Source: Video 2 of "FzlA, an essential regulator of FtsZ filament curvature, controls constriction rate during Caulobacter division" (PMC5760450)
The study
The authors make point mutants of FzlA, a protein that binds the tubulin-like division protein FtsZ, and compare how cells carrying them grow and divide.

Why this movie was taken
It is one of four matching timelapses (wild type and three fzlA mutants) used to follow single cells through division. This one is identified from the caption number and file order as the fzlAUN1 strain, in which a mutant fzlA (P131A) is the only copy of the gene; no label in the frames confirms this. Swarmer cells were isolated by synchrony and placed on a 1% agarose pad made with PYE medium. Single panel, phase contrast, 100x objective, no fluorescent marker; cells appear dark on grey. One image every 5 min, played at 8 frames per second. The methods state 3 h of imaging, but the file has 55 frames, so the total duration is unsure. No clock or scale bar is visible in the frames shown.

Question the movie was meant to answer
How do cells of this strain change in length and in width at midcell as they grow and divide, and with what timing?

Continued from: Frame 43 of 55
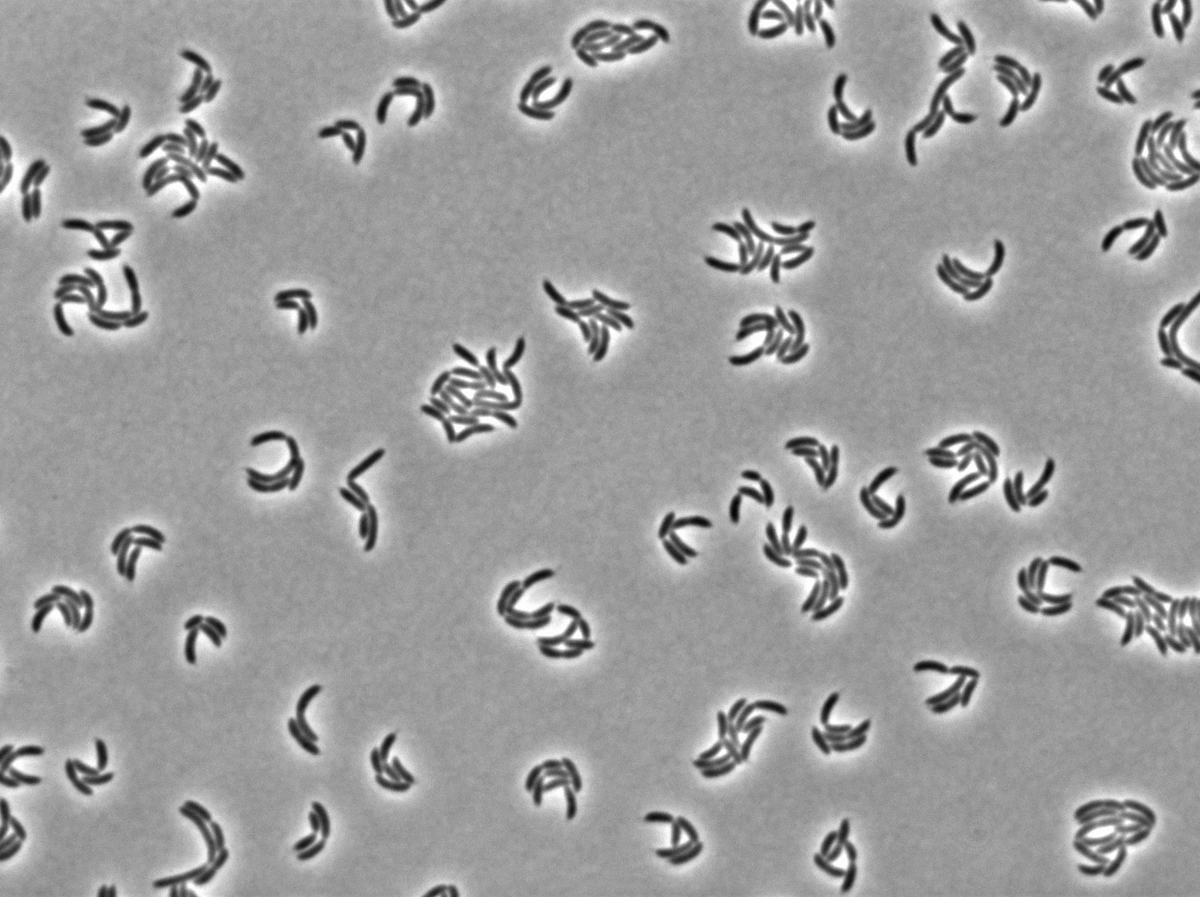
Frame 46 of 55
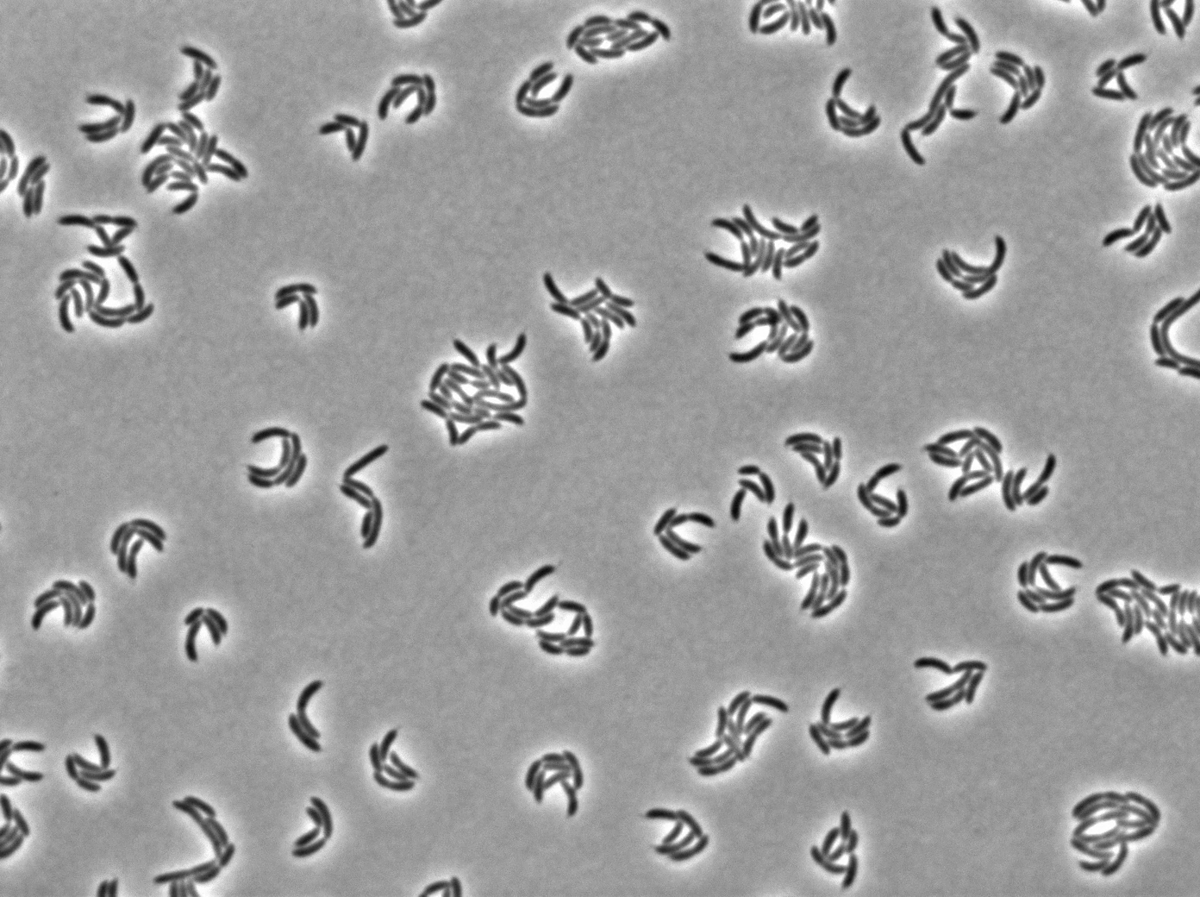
Third divisions continue to spread through the population one family at a time. In the small family whose long arc arches over shorter relatives, the arc folds at an existing narrow point within a single five-minute step, and its halves then meet at an angle. The long outer cell of a branched family bends more gradually, tightening to a sharp angle over about 15 minutes. Both fit a bridge that inward synthesis has thinned until it can no longer resist bending; the difference probably lies in how firmly agarose and neighbours hold the halves.

In a C-shaped family, the inner half of an arc that had already folded tilts away from its partner into the open centre over about 10 minutes. It is probably a newly freed daughter pushed by growth, though the angle alone does not prove that the bridge is cut.

Not every cell divides on schedule. Beside these families, a smooth band with no narrowing runs along the inside of a U-shaped chain at the field edge, and already looks longer than any normal dividing cell. Elsewhere the presumed P131A FzlA still supports division.

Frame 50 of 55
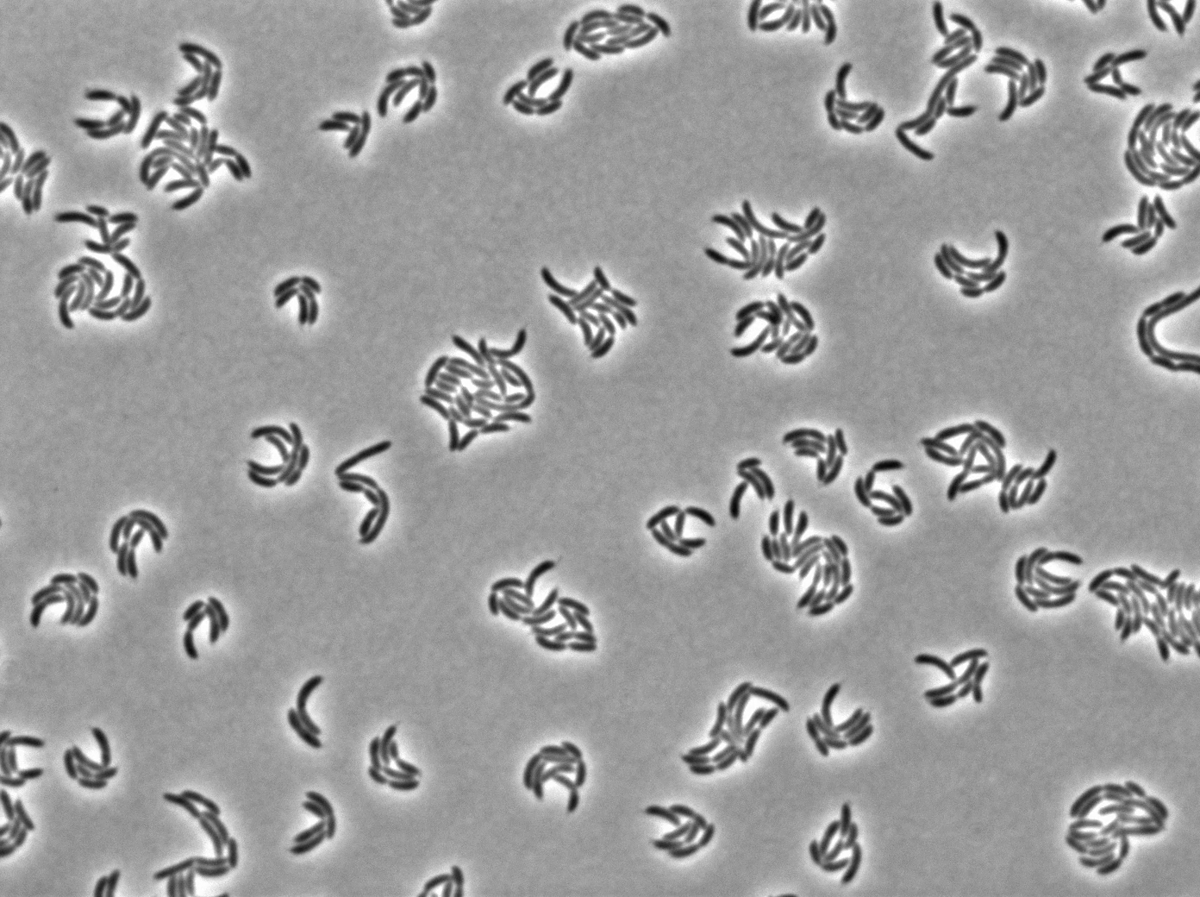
Families are packing into tighter clusters while their members keep dividing. Over these 20 minutes, an open-loop family at the edge of the field and a ring-like pair of groups near the centre partly close their gaps as curved cells come to lie side by side. Newly divided cells probably pivot at weakened or cut bridges, and continued elongation then pushes them into the free space.

In one small C-shaped family, the upper arc, a product of the second division, folds progressively over about 15 minutes until its outer half lies at a steep angle. This slow fold again suggests that the hinge can yield gradually as well as snap, probably depending on bridge thickness and contact with agarose or neighbours.

Daughters born half an hour or more after the lead cells are now narrowing in their turn, and in one early family the lead cell is just pinching for a fourth time. Divisions have therefore lost any common rhythm, as expected when stalked and swarmer lineages run at different cycle lengths. Width remains broadly steady, so growth and division stay coupled in most cells of this presumed P131A strain.

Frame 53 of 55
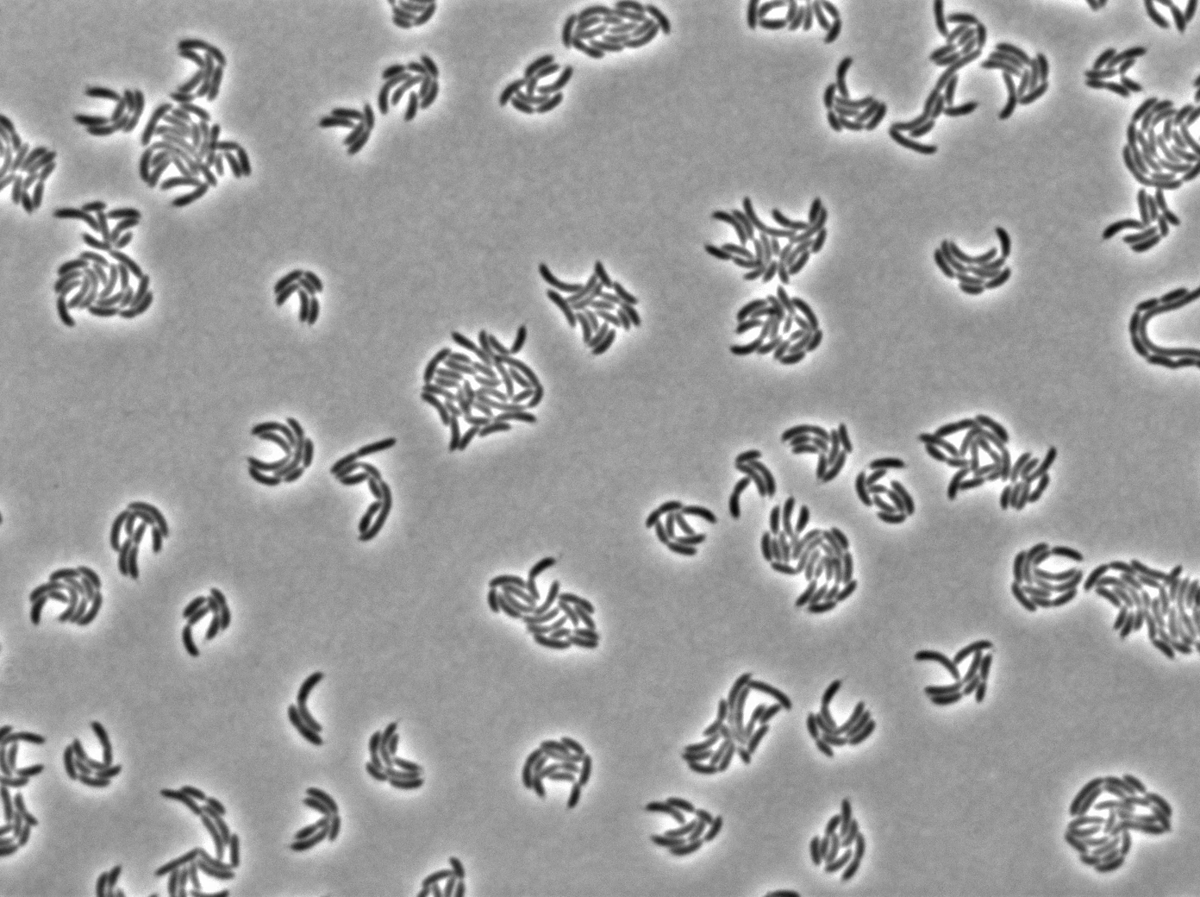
The leading lineages are now constricting for a fourth time, and freed halves elsewhere fill the gaps inside families. In an isolated V-shaped family, the straight arm, which was released in the previous round, narrows partway along; in two other families the lead cell folds at its new waist. These fourth waists come about an hour after the third, so the pace has not visibly slowed. In a small ring-like family, one side arc breaks into shorter bodies, mostly between 5 and 10 minutes into this interval, and the inner one tilts into the open centre. The arc projecting from the large central cluster also becomes a separate short body beside its neighbours.

Elsewhere, cells mainly lengthen at steady width, and crowding hides shallow waists.

The U-shaped group at the field edge combines two behaviours. Its outer file is a chain of cells of normal length, marked off by sharp gaps. Its inner file runs smoothly around the bend with no gap or waist, so it is probably a filament in which division has failed while growth continued. Its ends lie outside the field, and it is the exception among cells that otherwise divide.

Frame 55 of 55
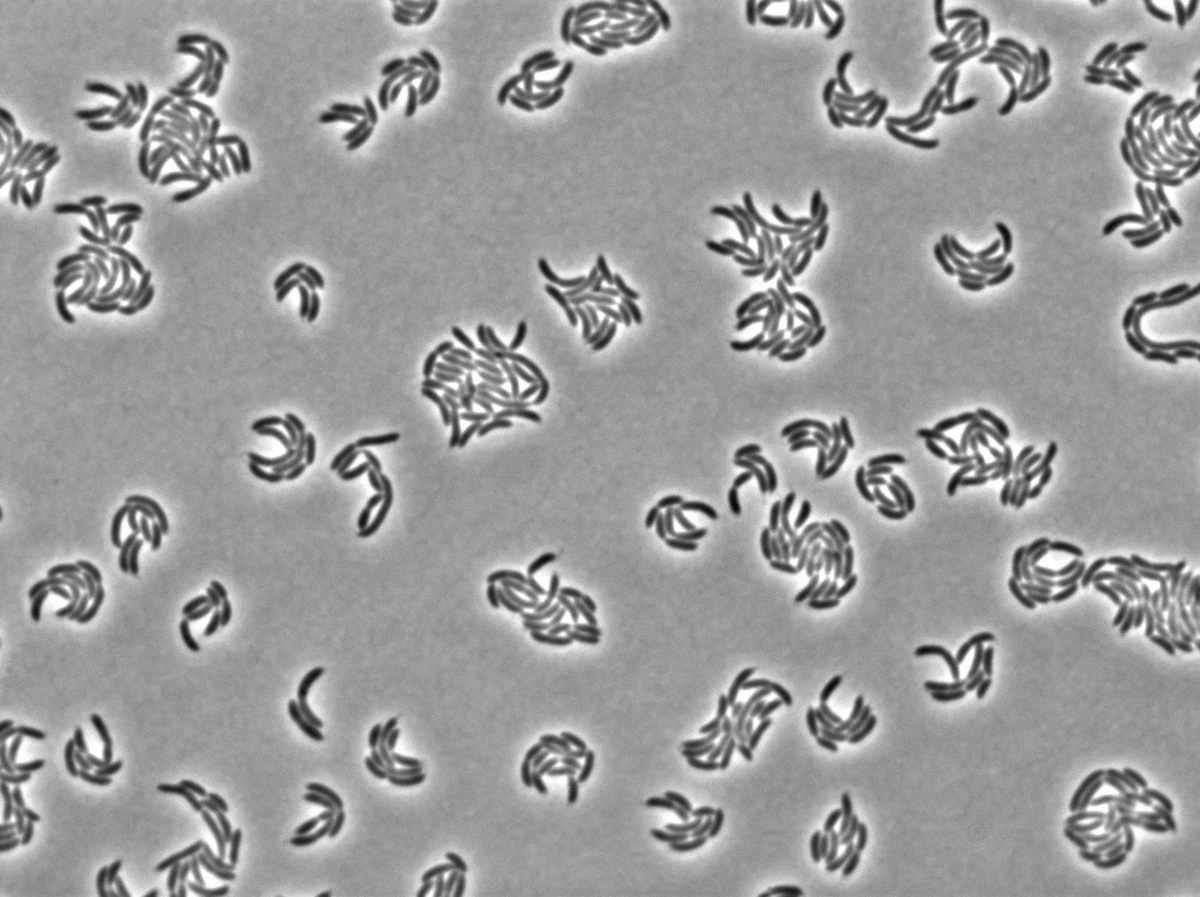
The families are still growing and dividing as the movie ends, and loosened cells keep settling into the spaces between relatives. In an arch-shaped family, a short cell swings into the central opening within the last five-minute step, probably as a thinned or cut bridge yields to growth pressure. The small ring-like family tightens more gradually as its members come to lie side by side. In the V-shaped family, the outer half of the narrowed arm tilts further, supporting a real division site there.

In the U-shaped group, short bodies of the outer file step out of line along both arms, so that file is a chain of dividing cells, some probably already separated. The inner file still shows no gap over a visible length about 2.6 times that at which cells of this strain normally look nearly parted. It is therefore probably a filament, perhaps one in which the presumed mutant FzlA, or something unrelated, failed to start constriction.

Overall, the presumed P131A FzlA supports up to four rounds of constriction in one lineage at nearly steady width. Absolute times depend on the stated five-minute interval, which gives 270 minutes rather than the three hours in the methods.

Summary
*Caulobacter* cells elongate, then an FtsZ ring, which FzlA binds, is known to direct inward wall synthesis near midcell. At the stated five-minute interval, 52 isolated founders lengthened by about 21% over the first 35 min at constant width, with at most faint narrowing. Waists then appeared in order of starting length (median first narrowing about 55 min), and about four in five cells had one by 70 min. Waists reached about half the body width by about 80 min (median), many cells folded there, and daughters first slipped out of line at about 80–90 min. The longer daughter showed a new waist from about 115–130 min and its sister about 10–35 min later. The leading cell of many families then divided again about every hour, with third waists from about 175 min and fourth ones from about 240 min. That is the rhythm expected of a stalked lineage, with swarmer daughters following after differentiation, although stalks are not visible. Families packed into curved clusters while width away from the waist stayed nearly steady. The presumed P131A FzlA therefore supports repeated division in most cells; one long smooth body at the field edge is probably a filament. Fifty-five frames span 270 min, against the stated 3 h; the caption's 2400-fold playback speed at 8 frames per second agrees with five minutes, but absolute times remain provisional.

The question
The movie answers well for the first division. Cells lengthen without a clear waist (frames 1–8), then narrow slightly off-centre (shorter half about 44% of length). From first detectable narrowing to a waist about half the body width takes about 25 min, during which the cell lengthens by about a quarter. The matching wild-type movie, measured in the same way, takes about 20 min, and its cells are about 8% shorter at that point. Constriction here is thus modestly slower than wild type, with a delay also seen among founders of matched starting length, but much faster than in the third mutant movie (about 35 min, presumed *fzlANH2*); early elongation is not slower. Limits remain: these founders started about 14% longer than wild type, optical resolution hides the last steps of closure, there is no scale bar, and phase contrast cannot date ring assembly or cytoplasmic sealing. Strain identity is inferred.

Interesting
1. Dividing cells fold at the waist, sometimes within one five-minute step (frames 43–44) and sometimes over 10–15 min (frames 40–43, 46–50). The bridge may become a hinge, or wall may grow inward unevenly. The folding is clear; its cause is uncertain. Track bend angle against waist width in wild type and mutant, with a fluorescent wall label, and repeat in straight cells lacking crescentin.

2. One isolated family still reads as about three bodies at frame 55, while others have many more. It also grows slowly: its area rises only about 20% from frame 40 to 55, when five other families gain about 55–70%. Slow growth, rather than a division block alone, may therefore explain its few divisions. I am fairly sure of the slow growth, not of its cause. Trace such lineages with a (p)ppGpp or replication reporter and stalk-pole markers.

3. A smooth body inside a U-shaped chain at the field edge (frames 34–55) shows no waist over about 2.6 times the normal dividing length, while cells beside it divide. It may be a filament whose divisome never started constricting, by chance or because the mutant FzlA is less reliable. Confidence is moderate, because its ends are out of view. Test by counting filaments in wild type and mutant, with FtsZ and chromosome markers.

